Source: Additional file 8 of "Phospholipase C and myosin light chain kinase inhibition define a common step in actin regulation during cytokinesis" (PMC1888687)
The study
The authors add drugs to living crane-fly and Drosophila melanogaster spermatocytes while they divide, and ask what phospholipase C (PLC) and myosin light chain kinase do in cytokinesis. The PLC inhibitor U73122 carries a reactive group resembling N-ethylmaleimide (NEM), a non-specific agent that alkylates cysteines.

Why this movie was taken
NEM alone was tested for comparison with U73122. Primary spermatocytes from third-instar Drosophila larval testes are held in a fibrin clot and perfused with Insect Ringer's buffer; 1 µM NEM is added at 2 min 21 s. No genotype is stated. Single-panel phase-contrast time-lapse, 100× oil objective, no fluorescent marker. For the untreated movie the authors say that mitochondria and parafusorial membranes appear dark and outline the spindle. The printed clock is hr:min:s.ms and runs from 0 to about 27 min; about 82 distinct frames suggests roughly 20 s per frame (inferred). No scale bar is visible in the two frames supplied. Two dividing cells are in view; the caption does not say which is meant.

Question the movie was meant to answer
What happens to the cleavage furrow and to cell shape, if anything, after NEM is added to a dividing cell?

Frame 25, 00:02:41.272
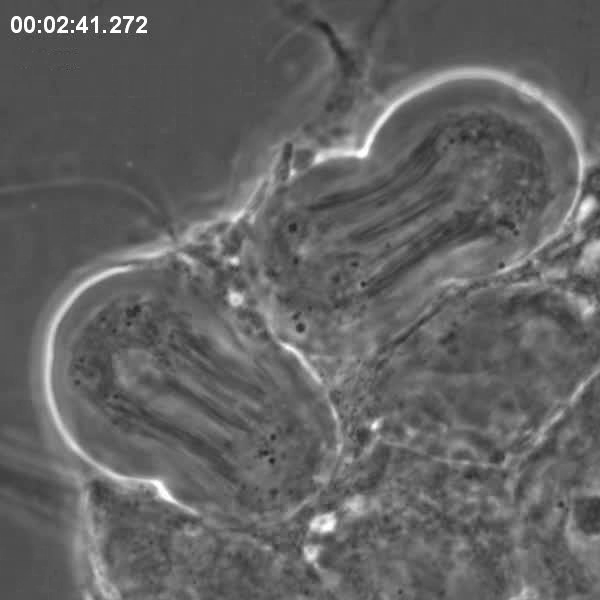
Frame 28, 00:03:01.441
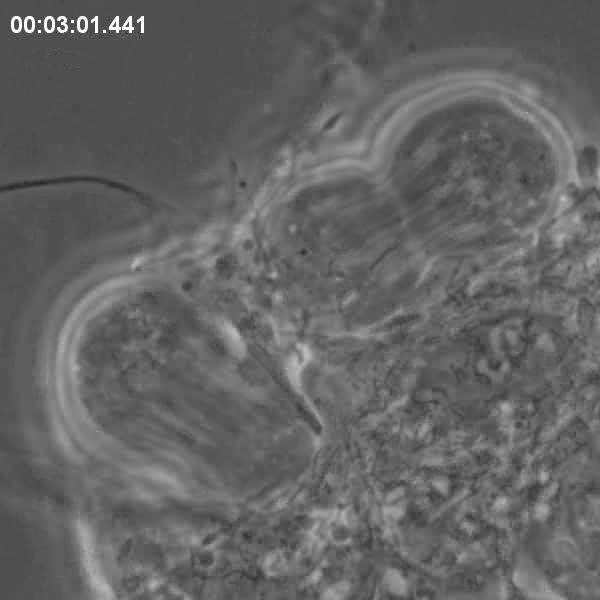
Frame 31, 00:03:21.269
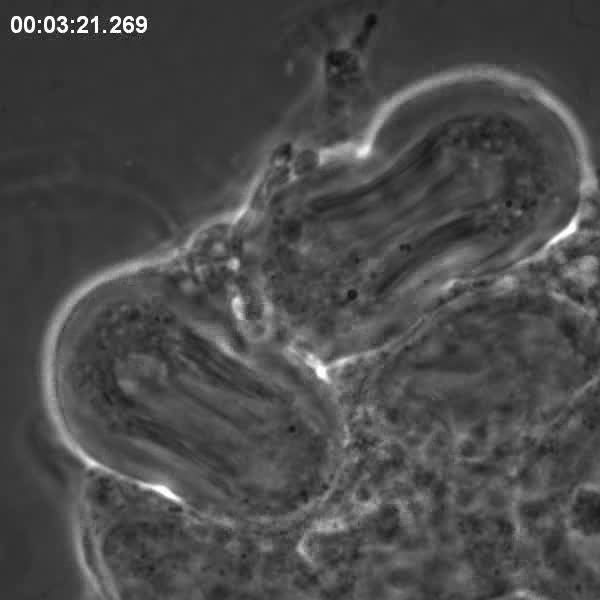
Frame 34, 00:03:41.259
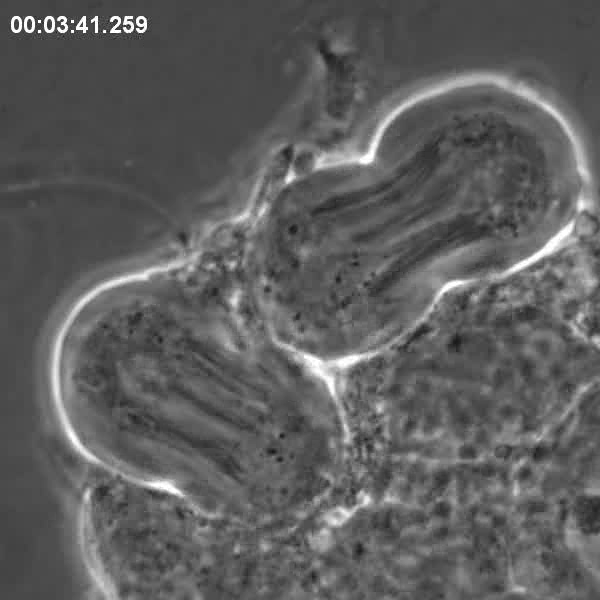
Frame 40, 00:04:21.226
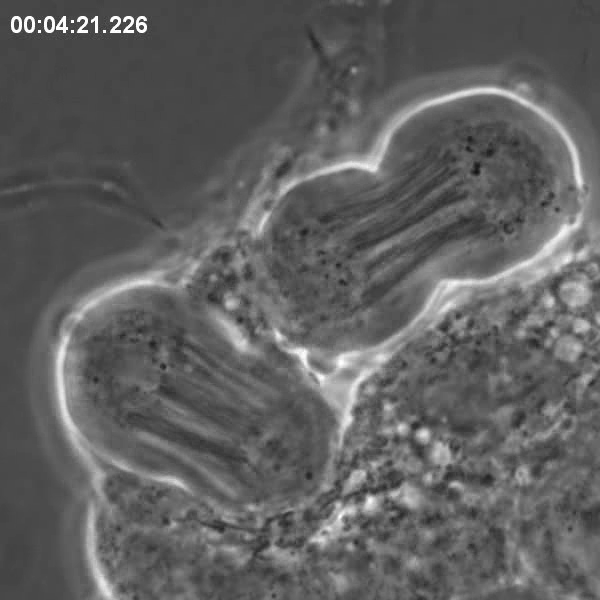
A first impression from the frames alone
The neighbouring tissue appears to peel off the leading spermatocyte before the blebs form, exposing the pole where one emerges. Seen: at 2:41 the flank lies against a polygonal neighbour with only a thin border. At 3:41, again in fairly sharp focus, a bright rim runs along the flank and a bright triangular gap opens at the inner pole. By 5:01 the gap is wide, and the inner bud sits in it. The notes put the newly distinct tissue-side notch down mostly to focus. Inference: loss of contact may have unmasked that notch and removed local confinement, so the first visible event after the solution change may be retraction or detachment of the tissue. Cysteine alkylation of adhesion or cytoskeletal proteins, or flow from perfusion, could each cause it. The outer pole was already free, so detachment cannot explain both blebs.

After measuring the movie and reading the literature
Neighbouring tissue draws away before NEM blebs appear
In one film, about a minute after a cysteine-blocking chemical was added, a piece of tissue drew back from one dividing fly sperm-forming cell and a gap opened, shortly before a bubble grew there and another grew on the free side of a second cell; what made the tissue move was not tested.

Untested first: no buffer-only switch, z-stack or label exists here, so why the tissue moved, and whether that mattered to the blebs, cannot be settled.

Two dividing fly spermatocytes lie beside a mass of testis tissue. The first reader thought the tissue peeled off the leading cell before blebs appeared. In this film, 1 of 1 with NEM in Drosophila, that is seen. Before NEM the flank shows no broad bright band at any focal level sampled, though a small wedge between the cells is there from the start. Bright space along flank and pole grows from at most 4,695 pixels before NEM to 10,049 at 3:41 and 18,272 at 5:01. Frames matched on the diffraction rings at the cell's free edge still show the opening, on three of four lines clearly and on one barely.

The tissue then converges: its left side moves in 24 pixels while the far right hardly moves. It loses about 10% of its area between 4:21 and 6:41, against an apparent 4% for the cell, and stops by 12-14 minutes. This speaks for shrinkage, not only a push. But during the first opening, 3:41-4:41, tissue strain is not different from zero, and the step before was not tracked. Flow or clot relaxation may therefore have started it. In the ML-7 film a similar opening is visible after the switch, without usable tracking.

Did loss of contact cause the blebs? The evidence is split. Of two large blebs, one grows on the leading cell at the uncovered pole, and that cell's free outer surface makes none of that size in the frames viewed. The other grows on the second cell, on a surface free all along, and both buds are first seen at 4:21. The paper's Figure 4B shows NEM blebs on a cell with no tissue mass against it, and the authors report fragmented cortical actin after NEM in crane-fly cells. So contact loss is not needed for NEM blebs, though it may have sited or shaped one. The lead of gap over bud is only two or three frames.

The passages and figures read in the paper (2, 4, 5, 6) do not report the retraction. The nearest paper opened, on nystatin in CHO cells, shows detachment with blebbing by another agent. What is left as new is one retraction in one preparation. I rate the observation sound, its cause open, and its interest low.

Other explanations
1. Perfusion or handling opened the gap (flow, clot relaxation): about 30%. For: onset right after the switch, no measurable tissue strain in frames 34-43, a similar sight in S9. Against: motion later converges and continues for minutes rather than shifting as a block.
2. Detachment itself caused or sited the leading cell's bleb: about 15%, and compatible with either cause of retraction. For: that bleb is at the uncovered pole, follows the gap by 40-60 s and fills the space. Against: 1 of 2 blebs is on a free surface, a small wedge was already open at frame 1, and Figure 4B has blebs without tissue.
3. Focus artefact: about 3%. For: repeated drift and resets. Against: matched pairs and near-zero tissue strain during later large drift.
4. The cell shrank or moved away: about 2%. For: cell strain -0.03 to -0.04. Against: similar values persist in late quiet runs, and the cell moves (+3,+6 px) toward the tissue.
Osmotic shrinkage and actomyosin contraction of the tissue cannot be told apart.

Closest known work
Nearest opened: PMC5082891 (passages opened). Same: an added agent gives peripheral detachment, shrinking footprint and blebs. Differs: nystatin, CHO cells, detachment from a dish, osmotic pores. Left as new: only that a neighbouring tissue fragment retracts from a dividing fly spermatocyte after a NEM switch, in one film.
PMC1888687 (source, opened): same movie; reports blebs and actin loss, not retraction in passages read.
PMC9016622 (passages opened): gentle compression reduces blebbing in breast cancer cells. Same: contact can restrain blebs. Differs: suppression lasts after release, so it does not predict blebs on release.
PMC8870657 (searched): Drosophila male meiosis review; no relevant passage returned.
PMC7588466 (abstract only): E-cadherin confines bleb-type protrusions to the front of zebrafish germ cells.
PMC2367025 (abstract only): thromboxane mimic causes border retraction and gaps in endothelium.

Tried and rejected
Focus drift as the whole cause: rejected by matched rings and quiet later runs. Pure rigid drift for the whole episode: rejected by convergent motion, but not rejected for the first opening (frames 25-34 untracked, 34-43 no strain). Frame 244 not used as a match (r at most 0.39 with frames 1 and 4). Frame 31 set aside for the lamp change. S9 tracking inconsistent. Searches for NEM with detachment, retraction or gaps gave no direct match. My earlier wording that blebs came up at both poles was wrong: they are on two cells.

